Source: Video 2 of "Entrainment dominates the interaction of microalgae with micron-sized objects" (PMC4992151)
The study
The authors mix the swimming green alga Chlamydomonas reinhardtii (wild-type strain CC125, about 10 µm long, with front-mounted flagella) with passive polystyrene beads 1 µm in diameter, and measure how the beads move at different algal concentrations, using microfluidic experiments, simulations and theory.

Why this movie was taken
It is a close view from the sedimentation experiment, in which algae and beads are in water in a chamber about 185 µm thick and the beads are denser than the liquid. Single panel, bright field, 60x magnification, 10 frames per second; the file has about 10 frames. There is no fluorescence; light below 765 nm was filtered out so that the algae would not respond to it. Beads at different depths look different because many are out of focus. A red dot is drawn on the frames; the paper does not explain it, but it probably marks one followed bead. No clock or scale bar is printed.

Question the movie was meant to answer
How does a single bead move when an alga swims in its neighbourhood?

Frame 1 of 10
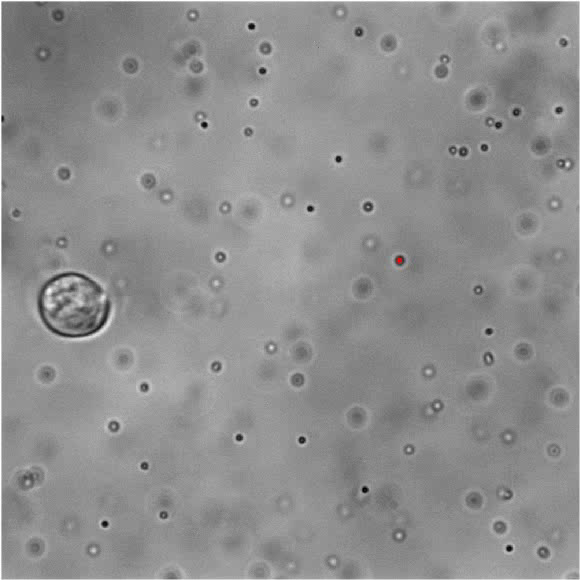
One in-focus Chlamydomonas cell shares the water with many 1 µm polystyrene beads, so living propulsion can be compared with passive motion. In other work, this alga pulls itself forward with two anterior flagella beating a breaststroke at roughly 50 Hz, at about 100 µm/s. Viscosity dominates at this scale: water moves only while the cell pushes on it, and the flow fades with distance. At 10 frames per second, each interval would span about five beats and perhaps one body length of swimming. The beads have no motor; they jiggle thermally, by a few tenths of a micron per interval, and sink slowly. The experiment asks what a passing swimmer adds to that.

The cell has a sharp, rounded wall and a granular interior, probably chloroplast and other organelles. Its flagella are not resolved, so I cannot yet tell its heading or whether it is beating. A bright gap in its outline, on the side toward the marked bead, could be the flagellar pole or an overlapping bead. The marked bead lies four to five cell diameters away, probably beyond strong influence for now. Faint broad shadows near the edges of the field may be other algae far out of focus. Beads are scattered through many depths with no obvious gathering around the alga, a useful starting point before any close encounter.

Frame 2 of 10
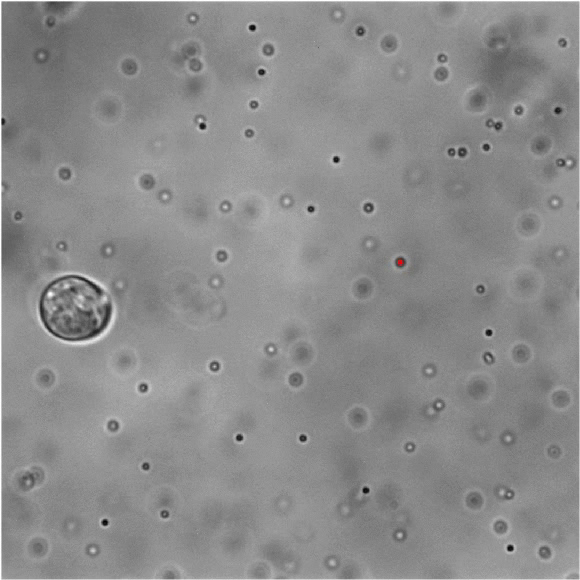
The in-focus alga is barely travelling: it shifts by roughly half a micron, where a cruising cell would cover about a body length. It may be resting, pressed against a wall or heading along the viewing axis; the frames cannot separate these. Its internal granules look rearranged, probably because the body has rolled or tilted slightly. The bright notch stays on the same side but the wall now looks more continuous there, so it is still no proof of a flagellar pole.

The marked bead steps about 0.3 µm and most neighbours make similarly small, poorly coordinated steps, as expected from thermal motion without a strong flow.

Other algae are probably swimming out of focus. Beyond the marked bead a broad blurred shadow advances about 10 µm, a cruising alga's pace; another darkens at the upper edge, and a third lies at the field edge close to the large alga. Beside the upper-edge shadow, one bead appears displaced by over a micron, perhaps dragged by that swimmer's flow, though one interval cannot establish this.

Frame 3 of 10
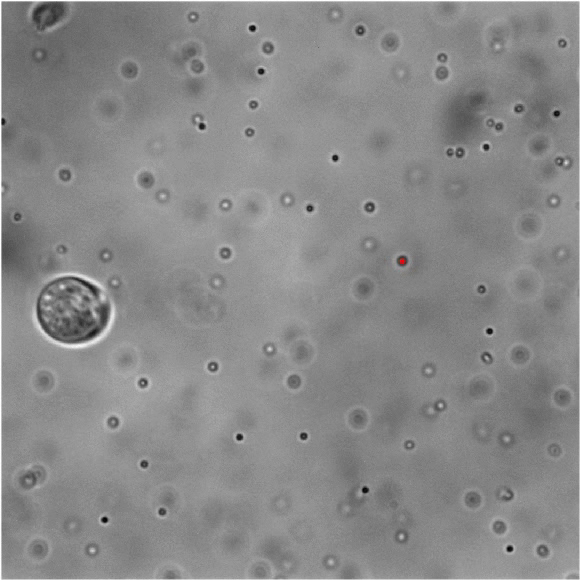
The out-of-focus alga beyond the marked bead is swimming at full speed: its shadow advances about 10 µm again, roughly 100 µm/s if the interval is 0.1 s, strengthening the reading that it is a motile cell. Its heading is diagonally toward the marked bead, now about 25 µm away in projection. Its flagella are probably driving this run, though the blur hides them.

Beads the shadow passes move only a few tenths of a micron in differing directions, so the swimmer probably lies at another depth, where its flow has faded before reaching them. The marked bead also moves about 0.3 µm, still within thermal motion.

At the upper edge, the second swimmer enters as an elongated, better-focused body, probably rising or sinking toward the focal plane. The bead beside it is no longer separately visible; it may be overlapped or displaced. The large resident alga again shifts under half a micron, so it is not the likely source of any coming encounter, while the shadow beside it darkens, probably another alga nearing the focal plane. A further, very faint shadow at the opposite edge may be one more deep cell.

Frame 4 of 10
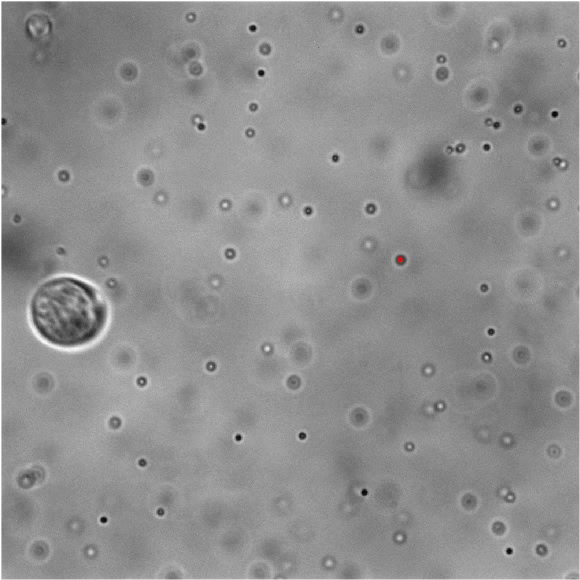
The swimming alga holds its fast run, closing to roughly 15 µm from the marked bead in projection after another 10 µm or so along nearly the same heading. Its steady course suggests its flagella are still beating evenly, though they remain unresolved. The marked bead steps only about 0.3 µm and is not pushed ahead, so thermal motion still suffices. The out-of-focus bead that the alga's shadow had partly covered reappears almost where it was, which supports the two passing at different depths. A bead pair just behind the alga moves together by 0.5–0.8 µm, perhaps in its flow, but one step is weak evidence.

Another, much more blurred alga is approaching the marked bead from the other side: a faint shadow has advanced about 10 µm and is now about 25 µm away. Two cells are therefore converging on the bead.

The large alga drifts about 0.7 µm and its interior changes again, consistent with slow turning. Two beads on its near side shift the same way, so shared local flow is possible. The upper-edge alga now appears as a small, round ring, perhaps the same cell turned end-on, though its identity is uncertain.

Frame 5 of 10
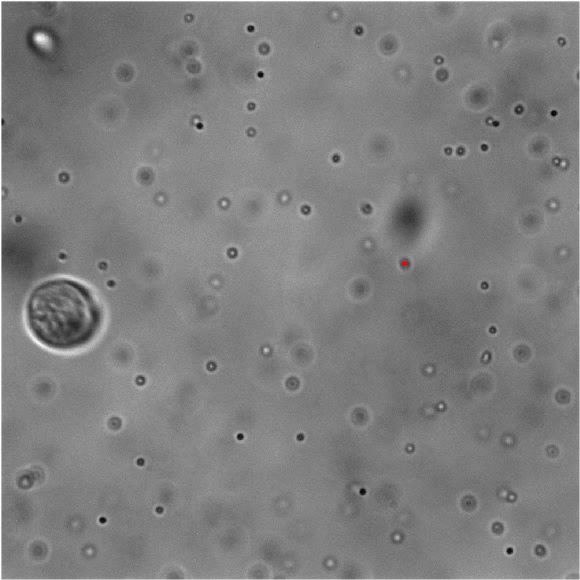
The swimming alga has reached the marked bead's neighbourhood: another run of 8–9 µm leaves it roughly 7 µm away in projection, less than one body length. Its shadow is darker, more compact and elongated along the heading, so the cell is probably also moving toward the focal plane.

The marked bead now makes its largest step so far, about 0.8–0.9 µm. Roughly 0.4 µm is typical thermal motion for a 1 µm bead over 0.1 s, and only one or two bead steps in a hundred here are this long, so flow from the approaching alga may be contributing. The step runs partly away from the cell and mostly sideways; one step cannot exclude chance. The other, deeper alga also closes in, to about 16 µm on the far side of the bead, but its strong blur puts it well away in depth. A bead beside the nearer swimmer shifts about 0.5 µm outward, while a blurrier one near the marked bead hardly moves, perhaps because it lies at another depth.

The large alga drifts about 0.8 µm, still far below cruising speed. The upper-edge alga moves about 2 µm and becomes bright-centred, probably through changing depth or tilt.

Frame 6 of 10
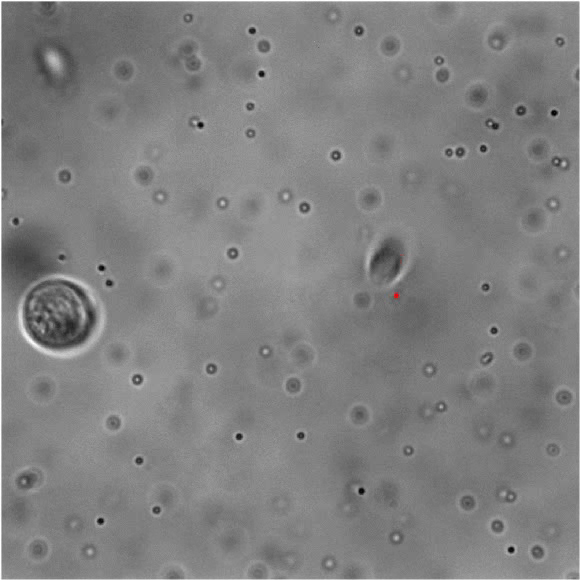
The swimming alga now seems to be carrying the marked bead along: the cell advances about 7 µm on its heading, and the marker jumps about 5 µm in nearly the same direction, over ten times a typical thermal step. The cell's sharper, elongated outline shows it has risen or sunk nearly into focus, bringing its strongest flow close to the bead. Viscous water clinging to the moving body probably drags the bead forward (entrainment), though direct contact cannot be excluded. The bead's own ring is not clear beneath the marker, so its exact position relies on the tracking.

A second alga crosses the same place: its broad shadow now overlaps the bead in projection. It is an unlikely carrier, because it is far out of focus and travels on a crossing course, more than 100° from the bead's jump.

A blurred bead ahead also moves roughly 2 µm forward, while one behind the cell's flank shifts about 1.7 µm rearward and defocuses. This fits forward drag by the body and perhaps backward flow from the unseen flagella, although the second alga's flow could add to the rearward shift. More distant beads barely move, so the disturbance is local. The large alga still only drifts, while the upper-edge alga travels almost 4 µm.

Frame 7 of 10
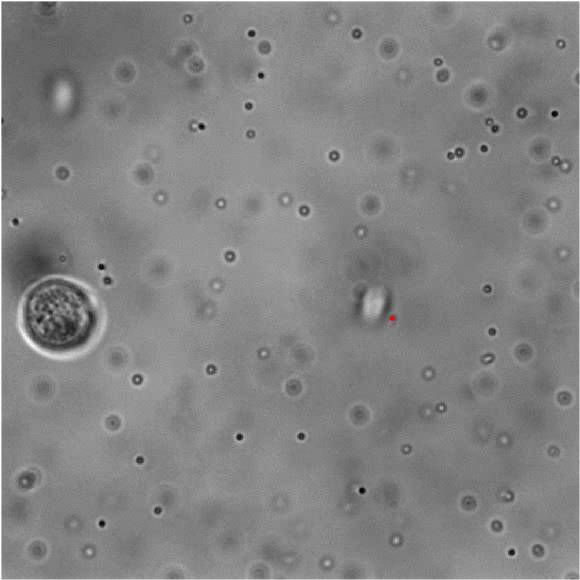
The swimming alga is still dragging the marked bead forward, but the cell is now overtaking it. The cell advances 7–8 µm and the marker only about 3.5 µm in nearly the same direction, still roughly nine times a thermal step. The bead has therefore slipped from ahead of the cell to beside the leading half of its flank. Entrainment fits this: water near the surface is carried with the body, but a bead slightly farther out moves more slowly and falls back. A faint bead halo now shows around the marker, which makes the tracking more credible. Intermittent contact with the wall or flagella remains possible.

The cell becomes bright-centred and blurred, so it has probably kept changing depth through the focal plane. The second, deeper alga has crossed about 10 µm past the bead and its shadow lies just behind the swimmer; the bead keeps going with the swimmer instead, which weakens the case for the second cell moving it. A bead behind the swimmer sharpens with little lateral movement, so it has probably shifted in depth, in the wake or in the second alga's flow. Distant beads still only jiggle. The upper alga swims about 5 µm, while the large one stays put.

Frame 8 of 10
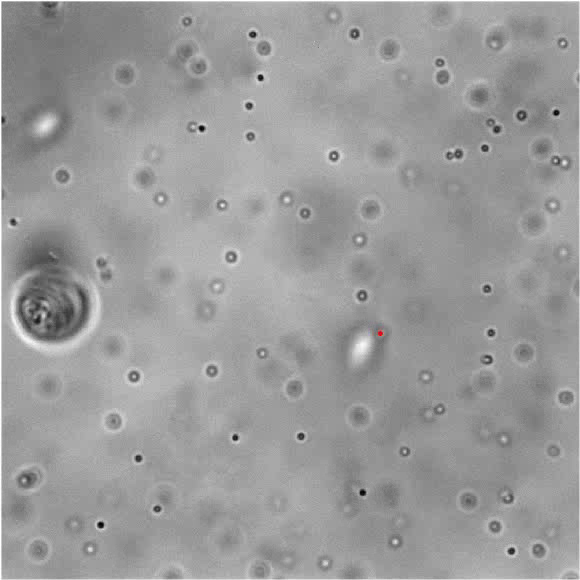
The marked bead is still being carried forward but is now slipping past the alga's midpoint. The alga swims another 7 µm, while the marker moves about 3 µm roughly the same way, trending slightly inward behind the cell. Their separation stays near 4 µm, but the bead has gone from the leading to the trailing half of the flank. That fits drag in the slower water just outside the body, with no lasting attachment. Beads behind the swimmer follow by up to about 1 µm, probably drawn along by its wake, and a sharp bead now lies where the cell had been. The second alga, now about 20 µm from the marker, is leaving on its crossing course without taking the bead with it.

The large alga is no longer quiet: it moves nearly 2 µm and its interior gives way to curved bands, probably as it shifts in depth or rolls. Two adjacent beads defocus together and another looks smeared, suggesting local flow. The dark shadow that has been creeping in from the field edge since the second frame, probably another alga, now overlaps its edge and could be the source instead of its own flagella.

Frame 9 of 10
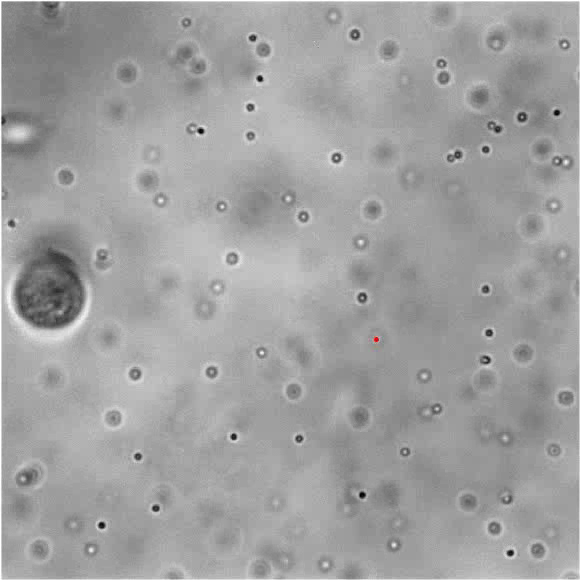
The swimming alga has left the marked bead behind, so the carrying phase is essentially over. The cell advances another 9 µm but fades to a faint bright smear, so it is still changing depth, and it is now about 11–12 µm from the marker. The bead moves only about 1 µm, still forward along the cell's path, which is more than a typical thermal step and probably reflects the weakening wake. It shows no spring-back: its steps since frame 5 add up to roughly 13 µm, a net transport that thermal motion could not plausibly produce in half a second. Release without a lasting bond again favours entrainment by water near the body.

The large alga moves about 2.4 µm toward the dark shadow beside it. Its interior is granular again, and nearby beads beside and behind it shift 1–2 µm the same way, so either it or the shadow's alga probably drags water here. The deep alga that had crossed the marked bead's path swims on by about 9 µm while a sharp bead near its path barely moves, consistent with separation in depth.

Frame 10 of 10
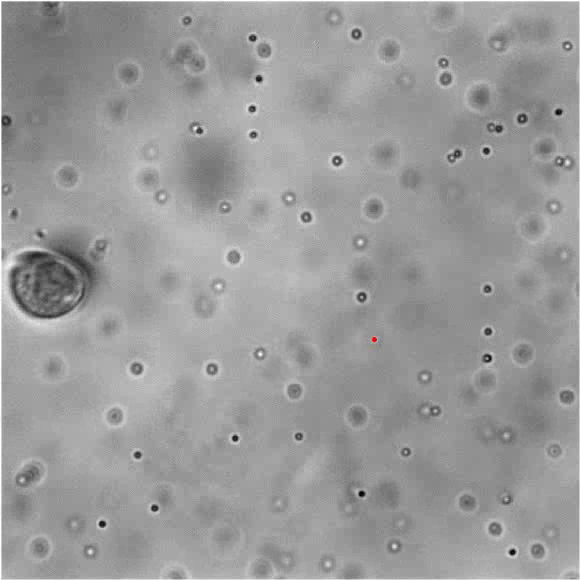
The marked bead is back to passive motion: it moves only about 0.3 µm, an ordinary thermal step, as the swimming alga draws away. That cell, now a very faint smear, appears to advance another 10–12 µm, leaving more than 20 µm between them in projection and perhaps more in depth. The bead neither follows it nor returns toward its starting place. Viscous flow stops almost as soon as its source leaves, so the large displacement remains. One close pass therefore gave a brief, directed jump between spells of jiggling. Entrainment explains this best, though unresolved flagellar contact remains possible.

The large alga changes from a round to an oval outline as its wall sharpens, probably by turning, and shifts about 1 µm. The dark shadow now shows on its other side, so another alga has probably passed above or below it. Two adjacent beads move roughly 1.5 µm similarly, consistent with local flow. The deep alga that crossed the encounter swims another 9–10 µm, yet a sharp bead overlapped by its shadow moves only about 0.5 µm: proximity in projection alone is not enough.

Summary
Chlamydomonas drags viscous water along as it swims, while the beads have no motor and only jiggle and sink. From 0 to 0.3 s the marked bead steps about 0.3–0.4 µm per frame, as thermal motion predicts, while an alga swimming at roughly 100 µm/s approaches it. (No scale bar is printed, so lengths are approximate.) At 0.4 s the cell is about 7 µm away and the bead takes a larger step, 0.8–0.9 µm. By 0.5 s the cell is nearly in focus and the bead has jumped about 5 µm along its heading. The bead advances another 3.5 µm and then 3 µm (0.6–0.7 s), slipping from ahead of the cell to its rear flank. At 0.8 s it moves about 1 µm as the cell departs, and by 0.9 s it is back to a thermal-sized step about 13 µm from its start, with no return. A second, much deeper alga crosses the same spot at 0.5–0.6 s on a different heading and does not take the bead along. Most beads farther away only jiggle, so the disturbance is local. Meanwhile a larger, rounder alga drifts about 3 µm until 0.6 s, then turns and shifts roughly 5 µm as a shadow, probably another alga, passes it.

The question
The bead moves in two ways: it jiggles while the alga is far away, then makes a brief, directed jump with the alga when the cell passes very close. The jump starts between frames 5 and 6, continues through frame 8, fades in frame 9 and is over by frame 10. The movie shows this clearly for one encounter, but answers the wider question only partly. Entrainment in water near the body probably explains it, since the bead slips back and is released. The paper's high-speed Movie 3, where the cell body and bead are resolved, shows the same order: a bead met at the front, carried, moved round the flank and left behind. Here contact with unresolved flagella cannot be excluded, depth is not measured, the bead's own image is unclear beneath the marker after the jump begins, and the crossing deep alga may have added some flow. How often such jumps occur needs many tracks.

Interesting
First, the large round alga drifts slowly, then shifts and turns as the shadow that had been closing on it since about 0.1 s overlaps and passes it. It may be a cell nearing division, or one stuck or lacking working flagella, moved by the other alga's flow or by contact. That it moved is certain; the cause is a guess. High-speed imaging of its flagella and longer recording for division would test this.

Second, two blurred beads beside the swimmer were displaced by nearly 2 µm as it passed, one forward and one rearward, yet both ended only about 1 µm from where they were at 0.4 s, while the marked bead kept its 13 µm. Close beads may be carried and slightly farther ones merely looped. I am moderately confident, though the second alga's flow and motion in depth could contribute. Holographic tracking of many beads against distance would measure it.

Third, the swimmer covers about 10 µm per frame at first, 7–8 µm while carrying the bead, and 9–12 µm afterwards. Tilt in depth is the likeliest cause, but flagella meeting a bead could alter their beat. Confidence is low. Kilohertz imaging with three-dimensional tracking, comparing passes with and without beads, would separate these.

